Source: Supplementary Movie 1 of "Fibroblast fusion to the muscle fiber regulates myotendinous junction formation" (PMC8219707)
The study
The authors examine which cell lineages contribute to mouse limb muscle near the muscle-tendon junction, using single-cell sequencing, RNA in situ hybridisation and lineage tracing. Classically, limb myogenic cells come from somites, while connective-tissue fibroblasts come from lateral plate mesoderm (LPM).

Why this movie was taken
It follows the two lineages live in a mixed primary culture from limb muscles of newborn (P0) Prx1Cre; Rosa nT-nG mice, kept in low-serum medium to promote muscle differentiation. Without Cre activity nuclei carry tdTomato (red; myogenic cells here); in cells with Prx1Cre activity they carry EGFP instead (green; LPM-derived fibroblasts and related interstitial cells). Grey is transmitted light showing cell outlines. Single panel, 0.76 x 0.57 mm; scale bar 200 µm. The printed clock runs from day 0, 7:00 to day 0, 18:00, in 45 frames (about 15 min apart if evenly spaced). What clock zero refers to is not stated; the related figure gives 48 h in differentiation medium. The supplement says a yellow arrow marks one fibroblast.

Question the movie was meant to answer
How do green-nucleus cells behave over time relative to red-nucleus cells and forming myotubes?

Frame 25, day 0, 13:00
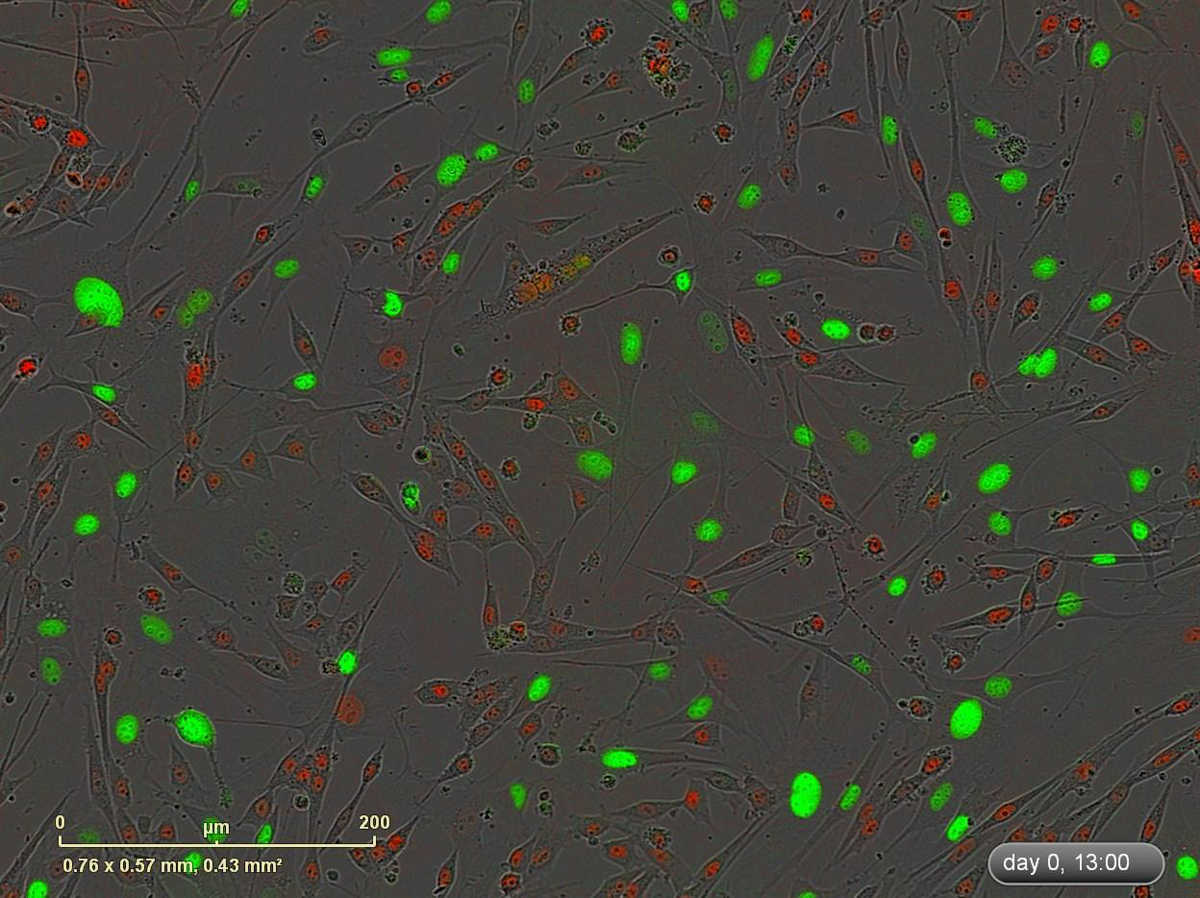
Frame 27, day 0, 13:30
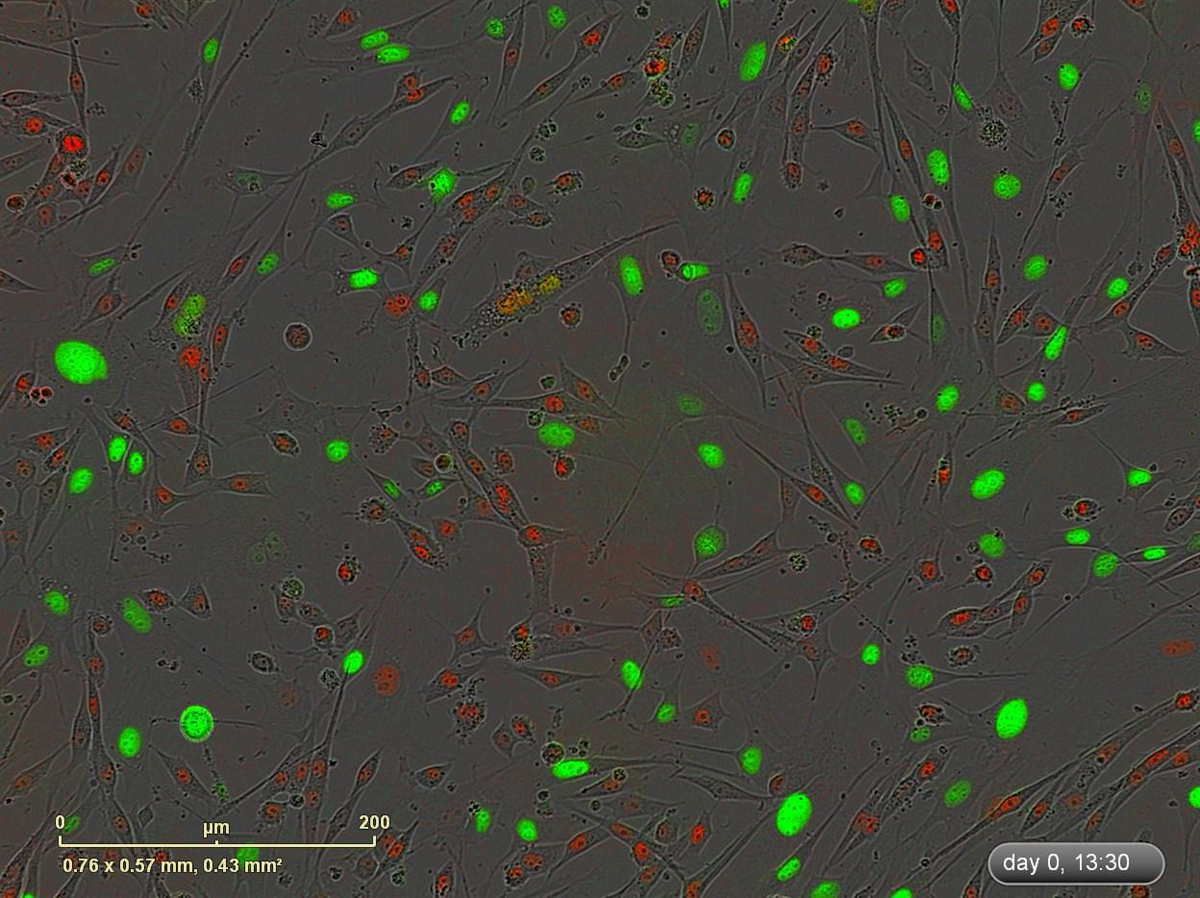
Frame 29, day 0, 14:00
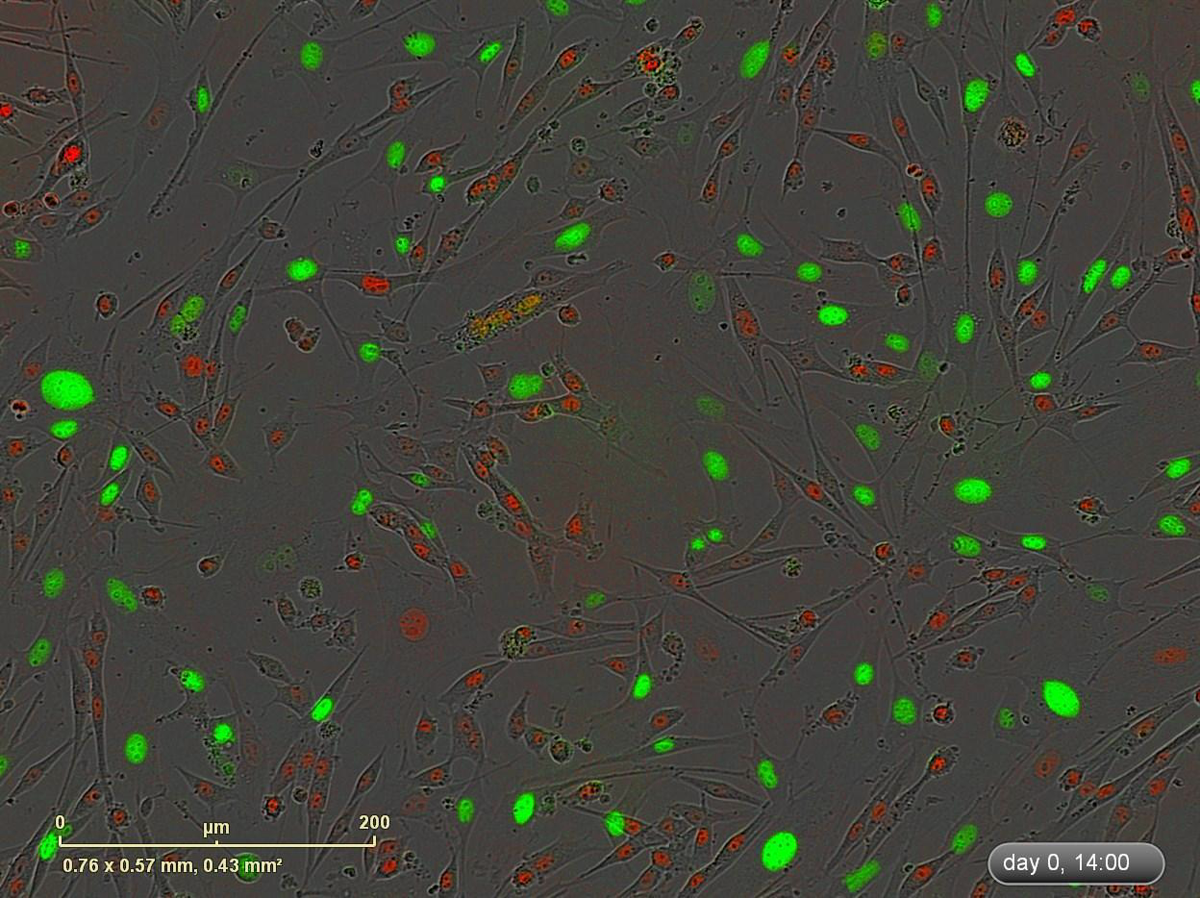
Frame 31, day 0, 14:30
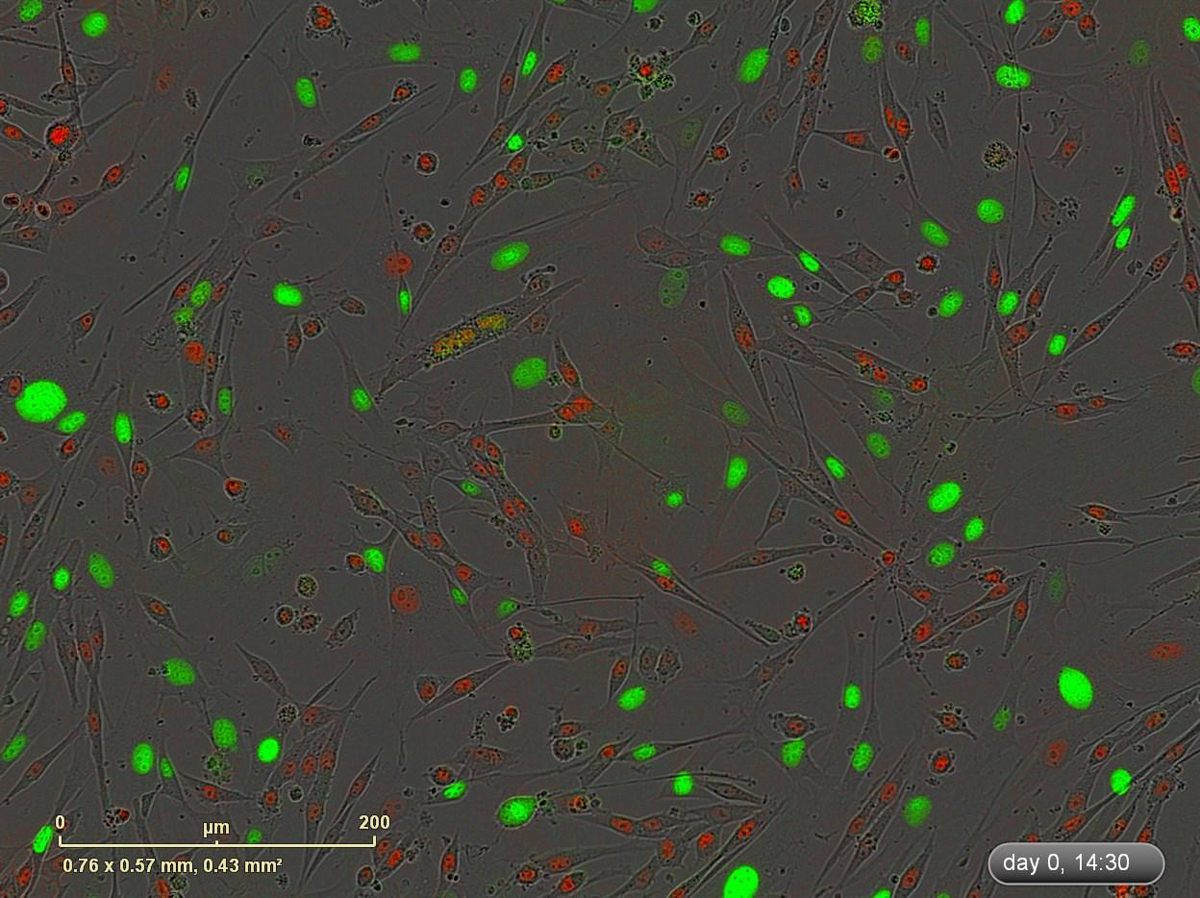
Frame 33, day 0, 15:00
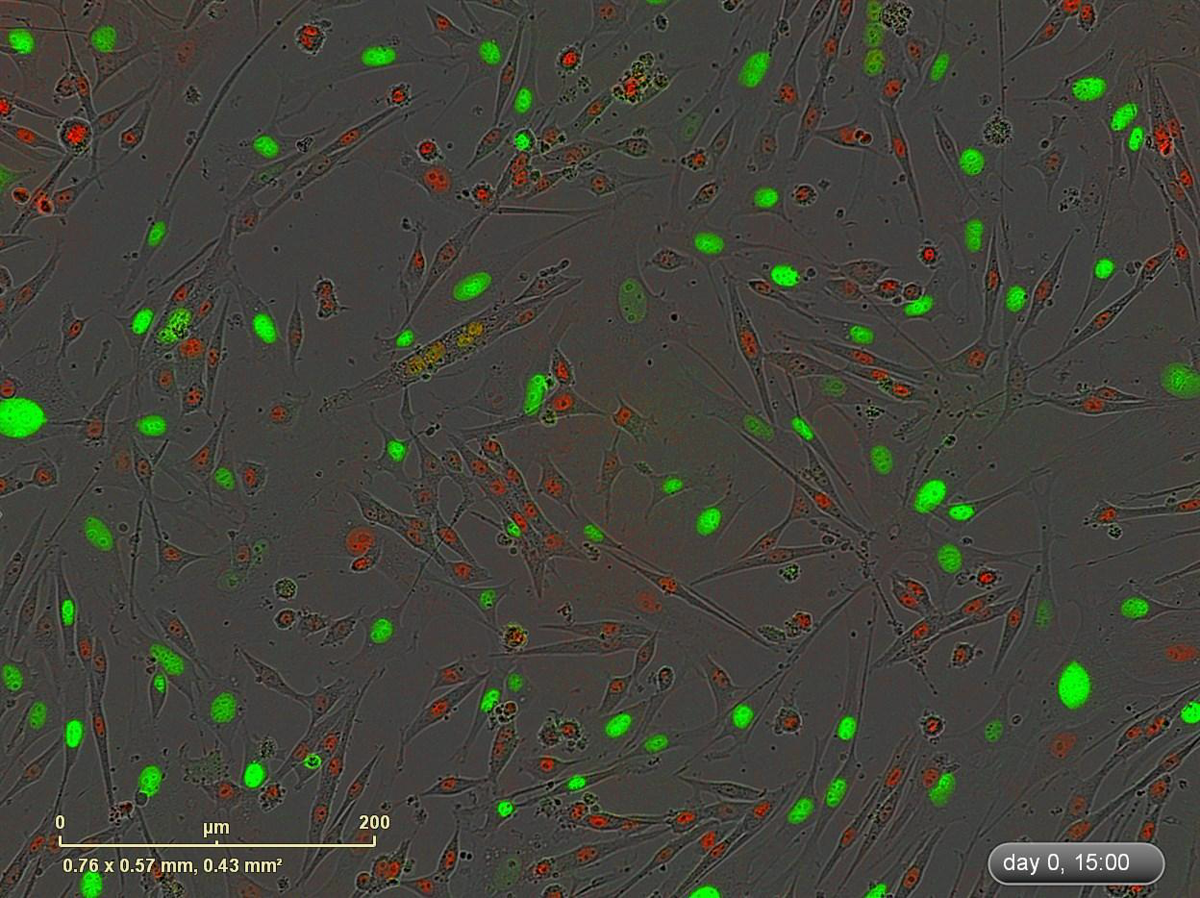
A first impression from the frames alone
EGFP share in the fused myotube seems high for one LPM-derived nucleus among four. The fibre held three tdTomato nuclei at 7:00 and the notes support one LPM-derived entry. Yet by 18:00 EGFP makes up about 0.4-0.55 of the signal in all four nuclei, against about 0.18 in single tdTomato cells, and the row looks strongly dual-labelled. If share tracked gene dosage, a one-in-four contribution might be expected to settle lower. Possible causes are higher EGFP expression or slower turnover, an unseen second entry, or Cre reaching the somite-derived nuclei and converting their reporter. The last would mean lineage labels in syncytia overstate how many nuclei came from the LPM. Display scaling makes shares non-stoichiometric, so this is a question, not a result.

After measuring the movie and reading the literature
Green share fits one ordinary fused green cell
In the one fusion followed, a green fibroblast joined a fibre with three red nuclei and all four nuclei turned mixed, but the fibre's total green only reached that of one average green cell, so nothing beyond one green nucleus is required, although conversion of red nuclei is not ruled out.

The tests that would settle this, genotyping single nuclei, staining for Cre and calibrating the channels, cannot be run on a movie. One fibre with one observed entry was measured.

The myotube starts with three red nuclei. A dim green fibroblast nucleus reaches it around frames 8-12. From frame 13 green appears in the nearest red nucleus, then in the far pair, and the entrant gains red. By frame 45, 4 of 4 nuclei are mixed with raw green share 0.42-0.59, against 0.16 in single red cells and 0.91 in single green cells. The observation holds.

The claim that this is high for one green nucleus among four does not. A median single green nucleus carries about six times the displayed signal of a median red one, so one green and three red random cells predict a share near 0.65, with a wide 5-95% range of 0.17-0.84. The fibre shows 0.43. Just before mixing the entrant plus red nuclei give 0.25, just after 0.26, so the early shift is redistribution. Total green then rises from 0.39 to 0.96 of one median green cell (0.83-1.00 in 18 settings).

Final content is not a production rate, so I tested rate as well. The fibre gains 4,600 green units per hour. Of automatically tracked single green nuclei followed for at least 12 frames, 10 of 19 gained as fast, so one cell can do this. For assumed EGFP half-lives of 5-50 h, the fibre makes 1.0-1.8 times a median cell's green. The upper end leaves room for a second green genome, or for a myotube that expresses more.

Several results cut against a firm verdict. Green rises unevenly, with a bump at frames 15-20. Both colours dip before mixing, so focus or shape affects totals. Red does not clearly rise once normalised to single red cells, so red cannot show that the three nuclei escaped Cre. Partial conversion therefore remains possible, at about one in ten. A second entry is less likely: the green cell touching the fibre has the same brightness before and after contact (31,800 and 34,600), and no fifth nucleus appears.

The other two movies are fixed renderings, and two other mixed syncytia here show no entry. The paper's Figs 3c-d and 4c show mixed rows without measuring them. What remains is modest: in this fibre colour is shared, so counting its EGFP-positive nuclei gives four after one entry. The mechanism of sharing is inferred. The stated excess comes from uncalibrated display colours.

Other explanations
1. Cre converts one or more of the three red nuclei: about 12%. For: the entrant is Prx1Cre-positive; G rises for hours; the 1.0-1.8-fold green synthesis leaves room for a second genome. Against: final G is no more than one average cell, and 10 of 19 single green tracks rise as fast. Total R does not clearly fall, but its slope relative to single red cells is indistinguishable from zero and tdTomato is long-lived (established knowledge), so red cannot exclude conversion.
2. Unseen second green entry: about 5%. For: an early bump in G at frames 15-20 while bright green cells touch the fibre. Against: the touching cell measures 31,800 at frame 15, overlaps the fibre at 16-17 and is separate again at frame 18 with 34,600; others also remain separate; no fifth nucleus is seen.
3. Slower EGFP turnover than tdTomato: cannot be separated here; it could add to the favoured reading.
4. Bleed-through, focus or fibre thickening as the whole cause: about 5%. Single red cells stay at 0.16, against bleed-through; focus or shape does alter totals but should not raise the share alone.

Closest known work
Nearest: PMC8219707 (source, opened): same movie, with mixed-label rows visible in Figs 3c-d and 4c. What is left as new is only the measurement of the share and its comparison with single cells.
PMC8219714 (opened in part, companion): LPM-derived nuclei in myofibres by nuclear reporters; passages read do not discuss sharing.
PMC8551216 (opened in part): RNAs disperse tens of microns from their nucleus of origin in muscle fibres; offers a mechanism, but no lineage reporter or dosage.
PMC3200330 (opened in part): induced fibroblast-myotube heterokaryons; no Cre or dosage in passages returned.
PMC7204059 (opened in part): H2B myonuclear label; nothing on sharing in the passage returned.
Ten searches of titles and abstracts found no paper measuring this share; weak evidence of absence.

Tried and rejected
- Raw share as gene dosage: rejected; green and red singles differ six-fold in display units.
- Rising total red as proof that red nuclei stay unconverted: withdrawn; not robust to dropping frames or to normalising by single red cells.
- "Smooth" green rise: withdrawn; bump at frames 15-20 and dip at 23. The slope survives without frames 15-20.
- Green share of new signal (0.64) as support for 1:3: dropped, since it depends on the unstable red slope.
- Three-nucleus chain (lead nucleus unmixed R 42 to 13, share 0.63 to 0.91) as evidence of conversion: not used, because entry is off-field and displayed red may be suppressed at high green; it does run in the direction conversion predicts.
- Two-nucleus cell as time course: already mixed when seen, share fluctuates 0.70-0.89.

